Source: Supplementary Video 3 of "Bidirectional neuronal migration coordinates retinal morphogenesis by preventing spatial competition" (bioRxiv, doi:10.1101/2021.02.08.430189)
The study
The authors use live imaging and staining of zebrafish retinas, human fetal retinas and human retinal organoids to follow newly forming photoreceptors, and in zebrafish they disturb microtubules or actomyosin to test their roles.

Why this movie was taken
It is the live view of photoreceptors in human tissue. Intact retinal organoids grown from human iPSCs (IMR90 clone 4) were electroporated at day 27 with two plasmids and filmed unperturbed by light-sheet microscopy at day 33 or 43 (which day is not stated for this movie). Left panel, magenta: caggs:Lyn-tdTomato, marking transfected cells. Right panel, yellow: hcrx:GFP, a human Crx-promoter reporter marking photoreceptors. The blue dot marks the followed photoreceptor in both panels. The methods give one image stack every 15 min, 1 µm steps. The printed clock is hours:minutes, 00:00 in the first frame and 30:00 in the last; whether it restarts between is not known. Scale bar 20 µm.

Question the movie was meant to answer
Does the cell body of an emerging human photoreceptor change position within the neuroepithelium over time, and if so, in what way?

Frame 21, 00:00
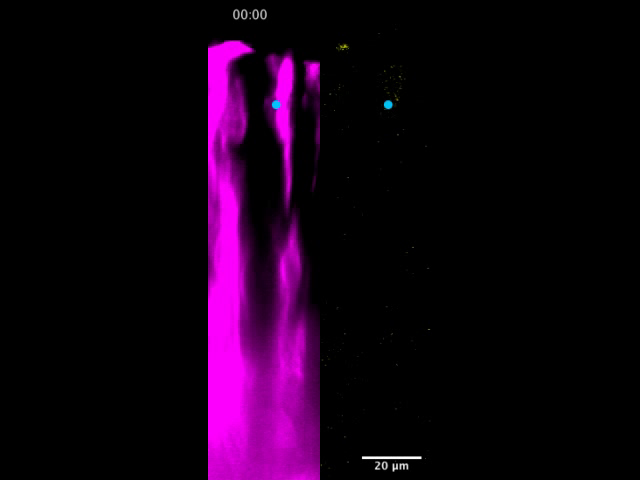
The human retinal organoid is a pseudostratified neuroepithelium in which elongated cells span from the apical surface, at the organoid's outer edge, toward the basal side. In vertebrate retinas generally, progenitor nuclei move along this axis and divide apically, and photoreceptors ultimately form a layer on the apical side. A newborn photoreceptor could therefore simply stay where it is born, or its cell body could move away and return. Moving would free apical space for further divisions, but would require force from microtubules, actomyosin or crowding by neighbours. This unperturbed movie can show the path, not the motor.

Membrane-targeted Lyn-tdTomato outlines the sparse transfected cells, while GFP reports Crx promoter activity and so commitment to photoreceptor fate. At the start, the followed cell's body lies in the apical region, roughly 15–20 µm below the surface. Its Crx reporter is faint, but a speckled patch just apical to the tracking mark already stands out from the almost empty background, so the cell has probably begun to accumulate GFP. The patch also overlaps very bright tdTomato, so some bleed-through remains possible. At the mark, a brightly labelled, spindle-shaped cell tapers into a thin basally directed process, with a dimmer profile pressed against it. Their overlap leaves unclear which membranes belong to the photoreceptor, and whether it is attached at both ends.

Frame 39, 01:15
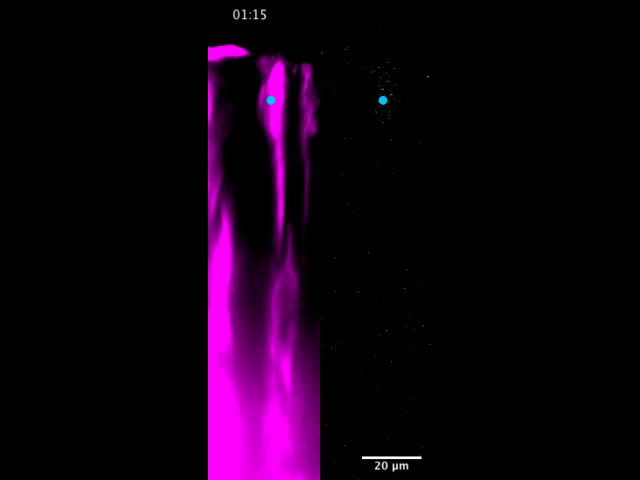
The photoreceptor's cell body has not clearly left the apical region in this first hour and a quarter. It sits roughly 15 µm below the labelled cell ends, and its net apical shift is only about 2 µm. Most of that comes in one step of nearly 4 µm between 00:30 and 00:45, which is partly undone by 01:00, so this is too small and uneven to call directed migration. If a larger excursion is coming, it has not visibly begun.

Crx-driven GFP stays weak and varies together with the background, but its speckles remain denser around and just apical to the mark than anywhere else inside the tissue. This supports the soma's apical position and suggests the promoter is already active. No steady rise in reporter is detectable yet.

The bright spindle-shaped cell at the mark keeps its long basal process, now traceable about 10 µm farther. The process could be lengthening, but the neighbour on one side fades while the one on the other becomes clearer, so it may simply have come into the plane. The deeper labelled cell body elongates and drifts several micrometres basally, so movement differs between cells.

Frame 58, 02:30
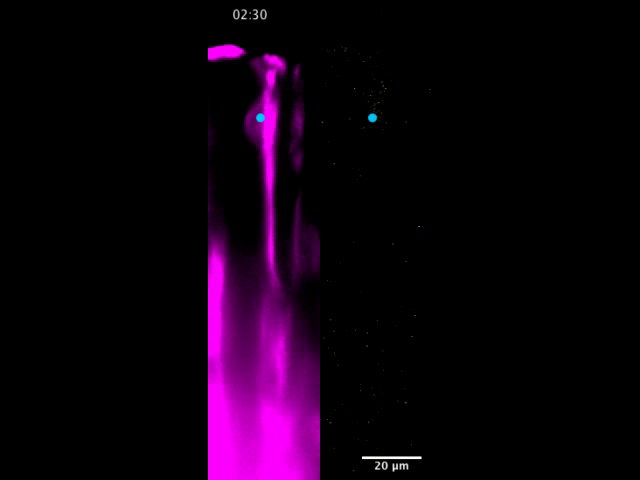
The photoreceptor's cell body now probably begins to move away from the apical surface, going from about 15 to 21 µm deep. Nearly all of that comes in one step of about 5 µm between 01:30 and 01:45, after which the cell holds its depth. The apical surface stays level, so the whole tissue has not shifted basally, whereas the small sideways shift is shared with neighbouring processes and is probably drift.

Beside the mark, the dim Lyn-tdTomato profile becomes a rounded bulge as the bright cell's apical part thins to a stalk ending at the surface. The soma may therefore be sinking while an apical attachment remains, but the bulge and stalk could belong to two cells. A nearby labelled cell body also extends deeper before breaking up in view, so crowding or local rearrangement remains possible alongside a cell-intrinsic motor.

Crx-driven GFP has not risen, and its faint speckles now lie mostly apical to the mark, which leaves the soma's exact depth uncertain.

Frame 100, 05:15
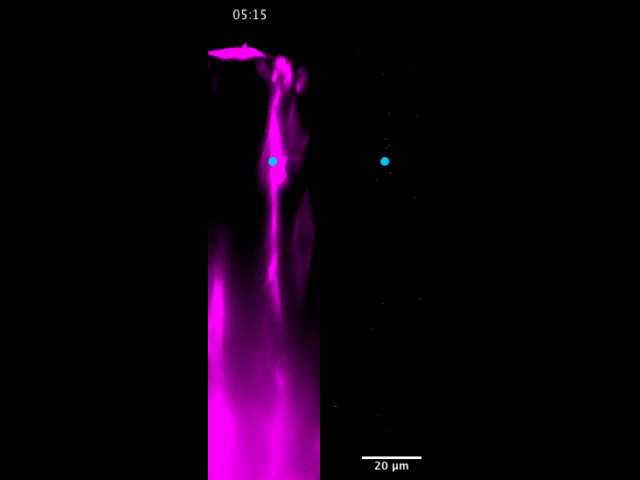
The photoreceptor's cell body now clearly moves basally, from about 21 to 37 µm below the apical surface. It stays near 21 µm until 03:45, sinks about 6 µm by 04:45, then covers nearly 10 µm in the last half hour. The earlier 5 µm step was therefore at most a brief start, with the sustained excursion beginning only after 03:45.

The dim rounded Lyn-tdTomato bulge descends with the mark, so it is probably the photoreceptor's soma, and by the end it overlaps the bright cell in view. The profile widens there below a longer, thin neck still reaching the apical surface. This fits a soma translocating while tethered apically, though overlap still hides which cell owns the neck. The surface stays level and a deeper neighbour shifts several micrometres apically over the last hour, so wholesale tissue sinking is unlikely.

In zebrafish retinal ganglion cells, basal translocation depends on stabilized microtubules on the apical side of the soma and on the basal process [PMC5767219]; a similar mechanism is possible here but untested. Crx-driven GFP speckles stand out around the soma until 04:45 but become hard to tell from background once it lies about 37 µm deep. Overlying tissue could hide so weak a signal, so this need not mean promoter shutdown.

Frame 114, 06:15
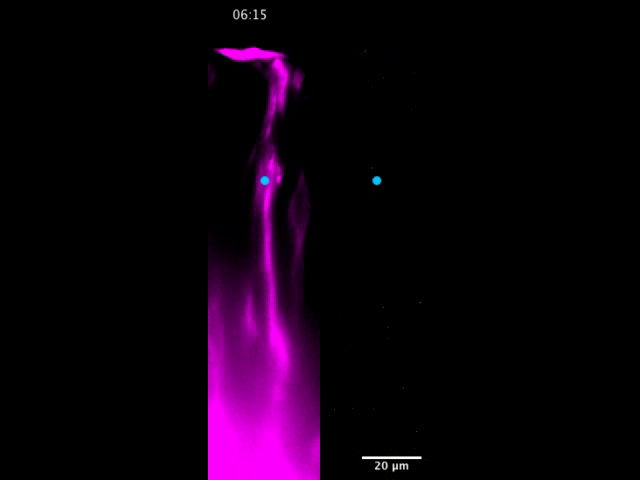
The photoreceptor's cell body completes another basal run and then pauses, going from about 37 to 45 µm deep between 05:15 and 05:45 and staying at 44–45 µm through 06:15. The final apical shift of 1–2 µm is too small to call a return. Movement thus comes in bursts, as if force acts intermittently or the soma meets crowded tissue.

A dim, spindle-shaped Lyn-tdTomato outline descends with the mark, with a brighter strand overlapping it. By 06:15 the strand looks thinner and patchier and runs to one side of the mark, while the dim outline remains centred on it. The dim cell is therefore the likelier photoreceptor, and the bright strand probably a second, overlapping cell. The labelled neck above lengthens, consistent with continued apical tethering, but by 06:15 it almost breaks just above the soma; probably part of it has left the plane, though detachment cannot be excluded.

The dim, spindle-shaped neighbour moves several micrometres apically, so this is not bulk tissue flow; exchange of space between cells remains possible. Crx-driven GFP shows no lasting rise: a transient patch at the apical surface appears as background speckle also increases, and lies far from this soma.

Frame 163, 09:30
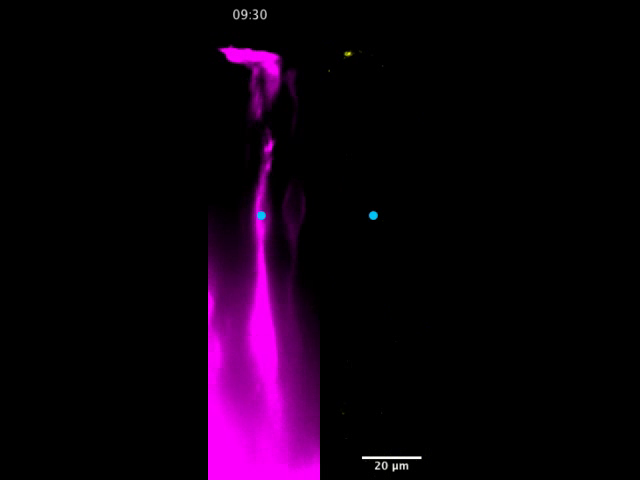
The photoreceptor's cell body resumes its basal movement, then slows. It goes from about 44 to 54 µm deep between 06:15 and 07:45, mostly in two steps of about 4 µm, then stays within roughly 52–56 µm through 09:30. The unlabelled-for-Crx spindle-shaped neighbour barely moves, and the followed soma draws level with it from about 10 µm more apical, so this is movement of one cell relative to its neighbour, not tissue flow. The slowdown may mean that driving force fades or that deeper tissue resists entry.

At 07:15–07:45 a dim, spindle-shaped Lyn-tdTomato body surrounds the mark; later a bright strand crosses it. The strand's own swelling lies deeper, so it probably belongs to another cell overlapping the photoreceptor. The apical neck breaks, rejoins and breaks again in view, which fits shifting focus better than permanent detachment.

Crx-driven GFP does not rise around the soma. Signal recurs only at the apical surface beside intense tdTomato, so it could be an apical ending, autofluorescence or bleed-through.

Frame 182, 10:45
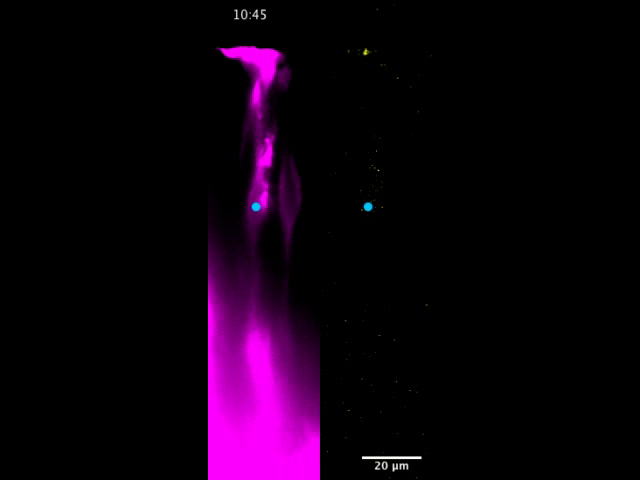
The photoreceptor's cell body reaches its deepest point so far and reverses. From about 55 µm it sinks to roughly 70 µm by 10:00, then climbs to about 64 µm at 10:15, 55 µm at 10:30 and 53 µm at 10:45. The apical surface stays level, so the soma itself turns around within about 15 minutes. The force balance has therefore switched direction, by a change of motor, recoil of a stretched apical process or pushing from deeper cells. The Crx-unlabelled neighbour also rises, but only about 6 µm, so shared crowding could contribute without explaining the whole climb.

At 10:00 a dim spindle-shaped Lyn-tdTomato body with a thin apical neck surrounds the mark, above the bright basal swelling. This favours the dim cell as the photoreceptor, still apically tethered; the bright strand, which then breaks up, is probably another cell.

Faint Crx-driven GFP speckles appear near the soma at 10:45, but they also follow the bright tdTomato fragments, so bleed-through remains possible. Whether the return continues is open.

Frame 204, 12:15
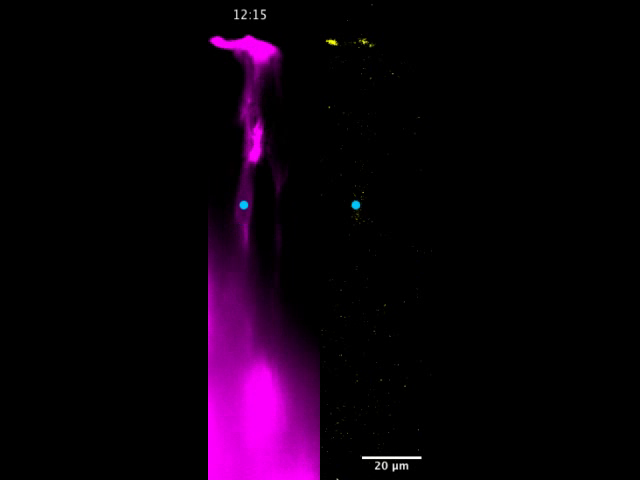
The photoreceptor's cell body does not continue its return. It wavers in mid-depth, going from about 53 µm below the apical surface to 59 µm at 11:15–11:30, up to 57 µm at 11:45, down to about 62 µm at 12:00 and back to about 56 µm by 12:15. The surface itself shifts about 1–1.5 µm outward with that last step, so only a small part of the soma's 8–9 µm apical jump is shared tissue movement. The earlier fast rise was thus a rebound from the deepest excursion rather than the start of sustained apical migration; opposing forces now seem nearly balanced, with the soma repeatedly moving both ways.

Between 11:00 and 11:15 the Crx-unlabelled neighbour's soma rises roughly 10 µm and rounds up as the photoreceptor sinks. It fades from view by 11:30, and a dim spindle reappears at its place by 12:00, so it has probably passed in and out of the plane. It could be a progenitor moving apically before division, but no division is visible. The opposite directions fit exchange of space, not bulk flow.

At 12:15, faint Crx-driven GFP speckles cluster around the dim, slender soma, well below the brightest tdTomato. This weakens the bleed-through explanation and supports this cell's identity.

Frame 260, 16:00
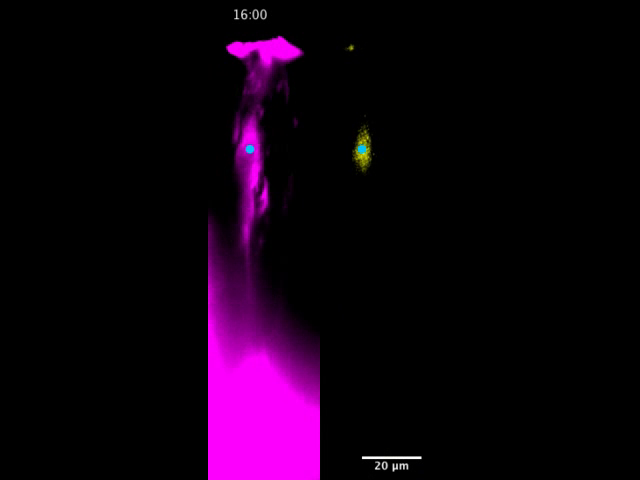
The photoreceptor now makes a sustained return toward the apical surface, in jumps. Its cell body waits at about 53–57 µm deep until 13:30, climbs to 50 µm by 14:00 and 46 µm by 14:15, pauses, then rises about 10 µm in a single 15-minute step to near 36 µm at 14:45. It stays at 36–38 µm through 16:00. The earlier near-balance of forces was therefore a pause. The Crx-unlabelled spindle-shaped neighbour rises only a few micrometres and is overtaken, so bulk tissue flow cannot explain the climb. A thin basal process trails the soma and labelled processes still reach the surface, consistent with translocation inside an elongated cell. Apical return depends on actomyosin in zebrafish photoreceptors but on dynein in mouse photoreceptor nuclei [PMC8356022]; this movie tests neither.

Crx-driven GFP becomes unmistakable around the start of the ascent: sparse speckles at 13:00–13:30 thicken by 13:45, while the soma is still 53 µm deep, and fill a spindle about 18 µm long by 14:45. It fits the dim soma rather than the bright strand beside it, confirming that cell as the photoreceptor and making bleed-through unlikely. At about 37 µm during the descent GFP was not distinguishable from background, so depth alone does not explain the rise, although a shallower soma is easier to image. Because GFP needs time to mature, promoter activation probably preceded the return.

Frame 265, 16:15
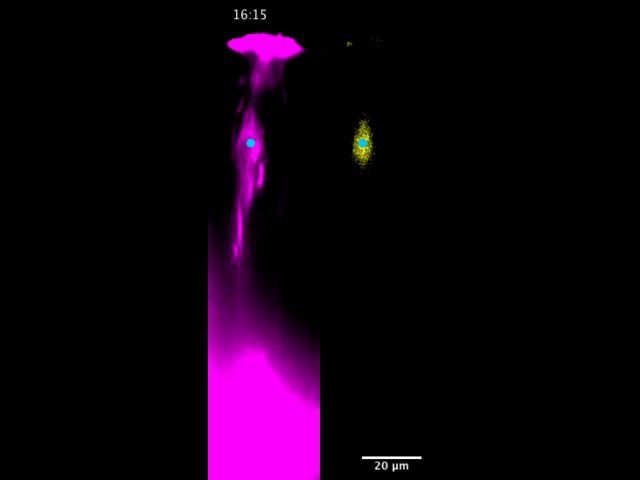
The photoreceptor's cell body stays in the pause that followed its climb. It shifts about 2 µm apically in one imaging step, but the apical surface and the small GFP-channel spot there shift outward by more than 1 µm too, so its depth remains near 37 µm. Most of this small move is therefore shared tissue motion or drift. The return has neither clearly resumed nor reversed, so any apical force is, for now, probably balanced by crowding or tethering.

Crx-driven GFP still fills a spindle about 16 µm long centred on the soma, slightly broader and denser than before. This fits continued reporter accumulation, although a small focus shift could do the same. Lyn-tdTomato now shows a profile tapering to a narrow neck above the soma and a thin basal strand below, consistent with a cell still stretched along the apicobasal axis. The bright fragment beside it shortens and sits several micrometres more apically, so adjacent membranes are rearranging or changing plane; overlap still leaves ownership of the basal strand uncertain.

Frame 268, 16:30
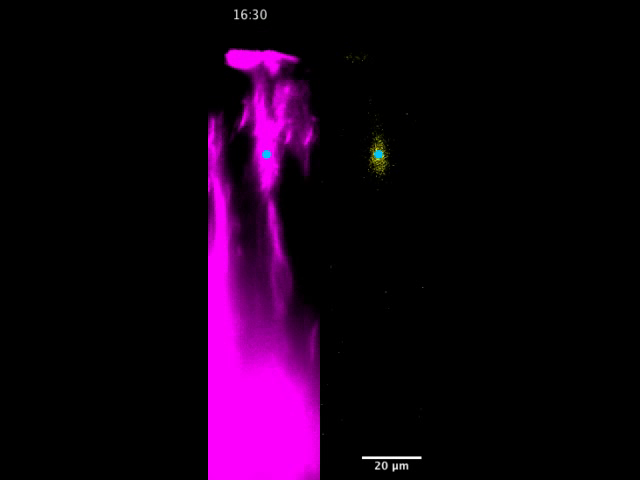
The photoreceptor's cell body probably remains in its pause, about 35 µm below the apical surface compared with 37 µm before. The mark, the surface and the surrounding membranes all jump by several micrometres in this single step, and new labelled cells appear beside the soma. The specimen or imaged plane has therefore probably shifted, perhaps with an interruption in filming, so neither the 1–2 µm apical gain nor the crowded neighbourhood can be read as migration or cell rearrangement.

The Crx-positive spindle at a similar depth makes this most likely the same cell, although continuity across the jump is not shown. Its GFP looks sparser and dimmer while Lyn-tdTomato brightens throughout, so this is better explained by plane or signal scaling than by promoter shutdown. A few GFP speckles now trail apically from the soma, perhaps marking its apical process. Beneath it, labelled membrane tapers into a thin basal process, consistent with a still-elongated cell, though overlap leaves its ownership open.

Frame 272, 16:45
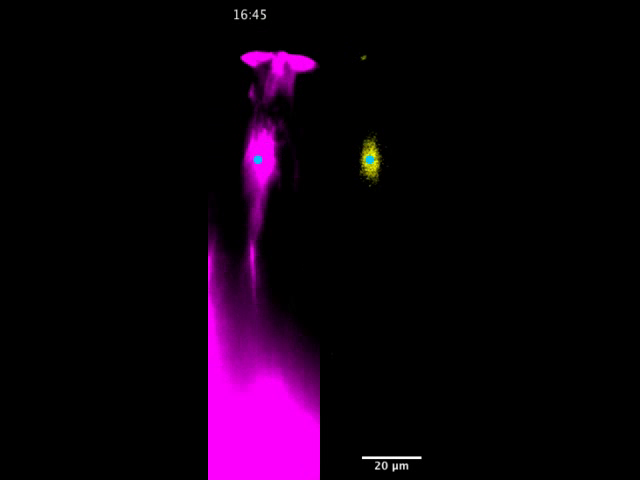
The photoreceptor's cell body probably stays paused at about 36–37 µm below the apical surface. The apparent 1–2 µm basal shift mirrors the gain in the previous step, so neither is evidence of migration. The surrounding cells again change abruptly: the crowded apical neighbours disappear while the labelled apical surface moves sideways relative to the soma. This suggests another change of specimen position or plane, so exact continuity of the cell remains an inference.

Crx-driven GFP now fills a dense spindle about 17 µm long and 7 µm wide, matching the Lyn-tdTomato-labelled soma. So large a rise in 15 minutes is too fast to credit to new expression and GFP maturation alone, but it supports the earlier view that the preceding dimming was not promoter shutdown.

With fewer overlapping cells, the soma can be seen tapering into a basal process traceable for roughly 35 µm, so this process more probably belongs to the photoreceptor. Only faint strands bridge the gap to the surface, leaving apical attachment unresolved.

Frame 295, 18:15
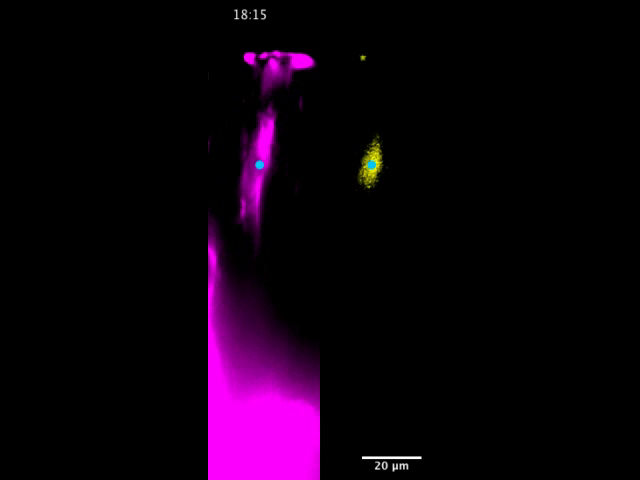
The photoreceptor's cell body makes a short basal relapse and partly recovers, rather than continuing its return. It stays near 36 µm below the apical surface until 17:15, sinks to about 41–42 µm by 17:45, then climbs to about 38 µm by 18:15. The surface is nearly level and the Crx-positive spindle shifts with the mark, so this is soma movement, though small. Basal and apical forces probably still compete around a mid-depth position; crowding could contribute.

Crx-driven GFP remains strong apart from a brief dip at 17:45, and its spindle tilts and widens basally. At 17:45 the bright Lyn-tdTomato body lies mostly apical to the mark, while a dimmer profile runs alongside and extends deeper. Two overlapping cells are therefore possible, and I was too confident in assigning the whole bright soma and its long basal process to the photoreceptor. That process becomes shorter in view after 17:30, by retraction or by leaving the plane. Apical attachment remains unresolved.

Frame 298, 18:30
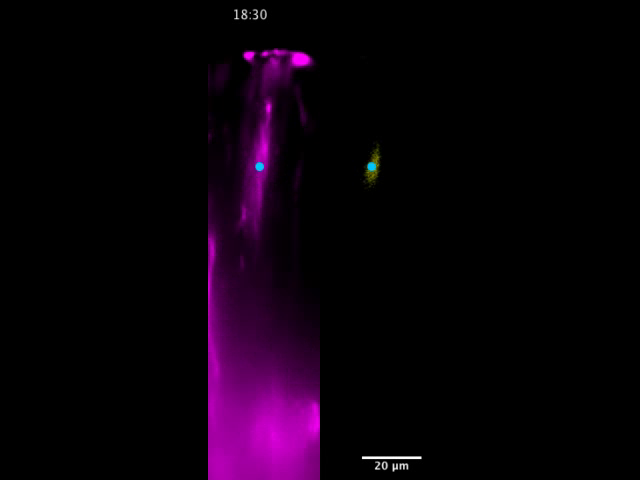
The photoreceptor's cell body stays in place, about 38 µm below the apical surface. Its mark and the surface separate by only about 1 µm, within the usual jitter, so the recovery from the basal relapse has neither continued nor reversed. Basal and apical forces are probably still close to balance.

The Crx-positive spindle keeps its position but narrows from about 8 to 5 µm and dims. Lyn-tdTomato falls at the same time in the soma and, most strongly, in the deep tissue, so a change of plane or signal scaling explains this better than promoter shutdown, which stable GFP would not reveal within 15 minutes anyway.

The labelled membrane at the soma now looks slimmer and tapers apically into a narrow neck, with faint strands bridging the remaining 15 µm or so to the surface. This fits an elongated cell still tethered apically, but dim neighbouring processes also appear, so the strands' ownership remains uncertain.

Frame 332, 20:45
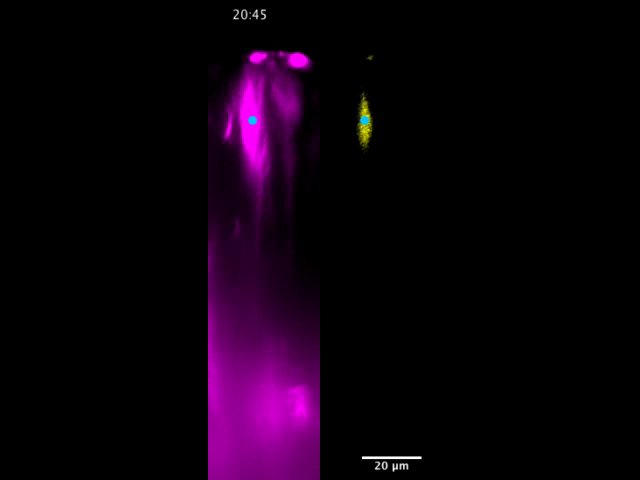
The photoreceptor's cell body resumes its apical return and nears the depth where it started, climbing from about 38 to 21 µm below the surface. Most of the climb is fast: about 8 µm between 18:45 and 19:15, then a pause and another 3–4 µm by 20:00. After that it roughly holds its position, and the last 2 µm gained come from the surface shifting inward. The mid-depth stall was therefore another pause in a return made by bursts. Actomyosin could drive it, as in zebrafish, but intermittent crowding could shape the same steps.

The Crx-positive spindle travels with the mark and has a long apical taper at 19:15, probably cytoplasm extending into the apical process. Lyn-tdTomato now runs from the soma almost to the surface and into a thin basal process, consistent with translocation within an elongated cell. Stronger GFP fits continued accumulation, although tdTomato brightens too. A dim Crx-unlabelled neighbour appears rounded near the surface at 20:00, then elongated by 20:45; division is not resolved.

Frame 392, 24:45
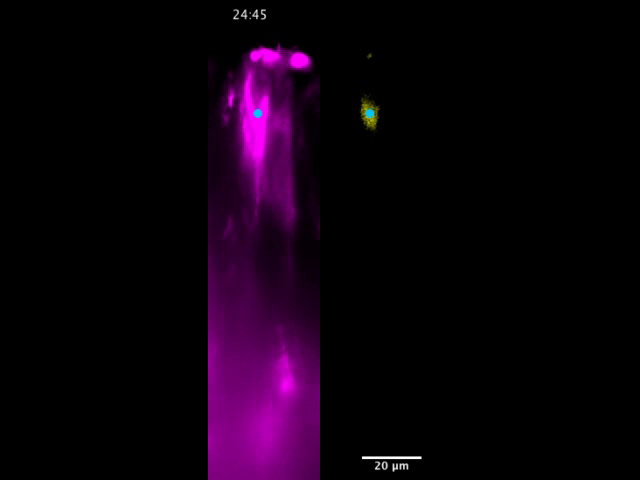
The photoreceptor's cell body now largely stays in the apical region, at about the depth where it started, with one brief basal dip. It rises from about 21 to 18–19 µm below the surface and holds there until 22:00, slides to about 22 µm by 22:45 and recovers slightly, then drops 6–7 µm in one 15-minute step to about 26 µm at 23:15. It regains most of this within half an hour and reaches 19 µm by 24:45. The surface stays nearly level and the Crx-positive soma drops with the mark, so the dip is soma movement. It is much smaller than the earlier excursion, so basal displacement is probably now readily reversed, by actomyosin or a lack of space below.

The Crx-positive soma also changes shape around this dip, from a slender spindle about 19 µm long and 5–6 µm wide to a more compact body 12–17 µm long and about 8 µm wide. This could be relaxation after translocation, though dimmer GFP at the end may exaggerate the shortening.

Lyn-tdTomato forks apical to the soma, so the bright profile I read as one tethered cell at 20:45 may include two cells. The dim Crx-unlabelled neighbour extends deeper as the photoreceptor settles, consistent with apical crowding or exchange of space.

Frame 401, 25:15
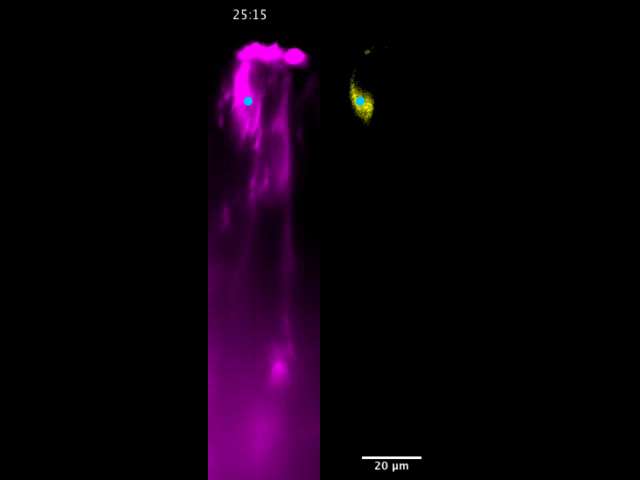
The photoreceptor's cell body makes one more small apical step, from about 19 µm to roughly 16 µm below the surface. Between 24:45 and 25:00 it only shifts with the surface; the gain comes by 25:15, when the surface is level and the basal edge of the Crx-driven GFP pulls up about 5 µm. The adjacent Crx-unlabelled membrane does not rise with it, but a deeper labelled body moves apically several micrometres over the half hour, so local tissue movement may contribute.

Crx-driven GFP changes from a compact body to a teardrop, with a tail curving to within about 5 µm of the surface. The tail follows the bright Lyn-tdTomato arm that reaches the surface, so that arm of the fork is probably the photoreceptor's apical process. This favours continued tethering, with the soma drawn or pushed along it; the motor remains untested.

The basal end of the bright profile shortens and frays into strands, through retraction or a change of plane.

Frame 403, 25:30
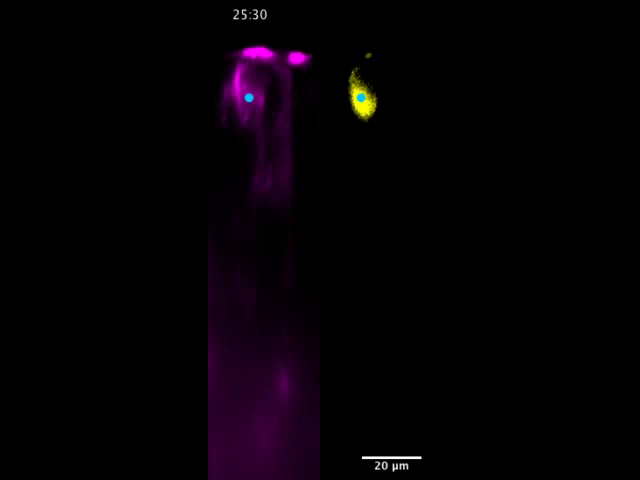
The photoreceptor's cell body settles at the apical position it just reached, about 15–16 µm below the surface. Its shift of about 1 µm is within the usual jitter, so the last step has neither visibly reversed nor clearly continued. The deeper labelled body drops back basally by about 4 µm without the soma following, which weakens my suggestion that local tissue movement contributed to that step.

The Crx-positive soma looks fuller, about 9 rather than 8 µm wide, and keeps its apical tail. Its GFP brightens too much for 15 minutes of expression, while Lyn-tdTomato dims throughout the tissue; plane or signal scaling is the likelier cause and could exaggerate the widening.

With less glare, Lyn-tdTomato outlines a darker interior around the mark, as expected for one cell's membrane around its soma. Its brightest edge runs up beside the GFP tail nearly to the surface, supporting a retained apical process. The basal strands fade with the overall dimming, so retraction cannot be judged.

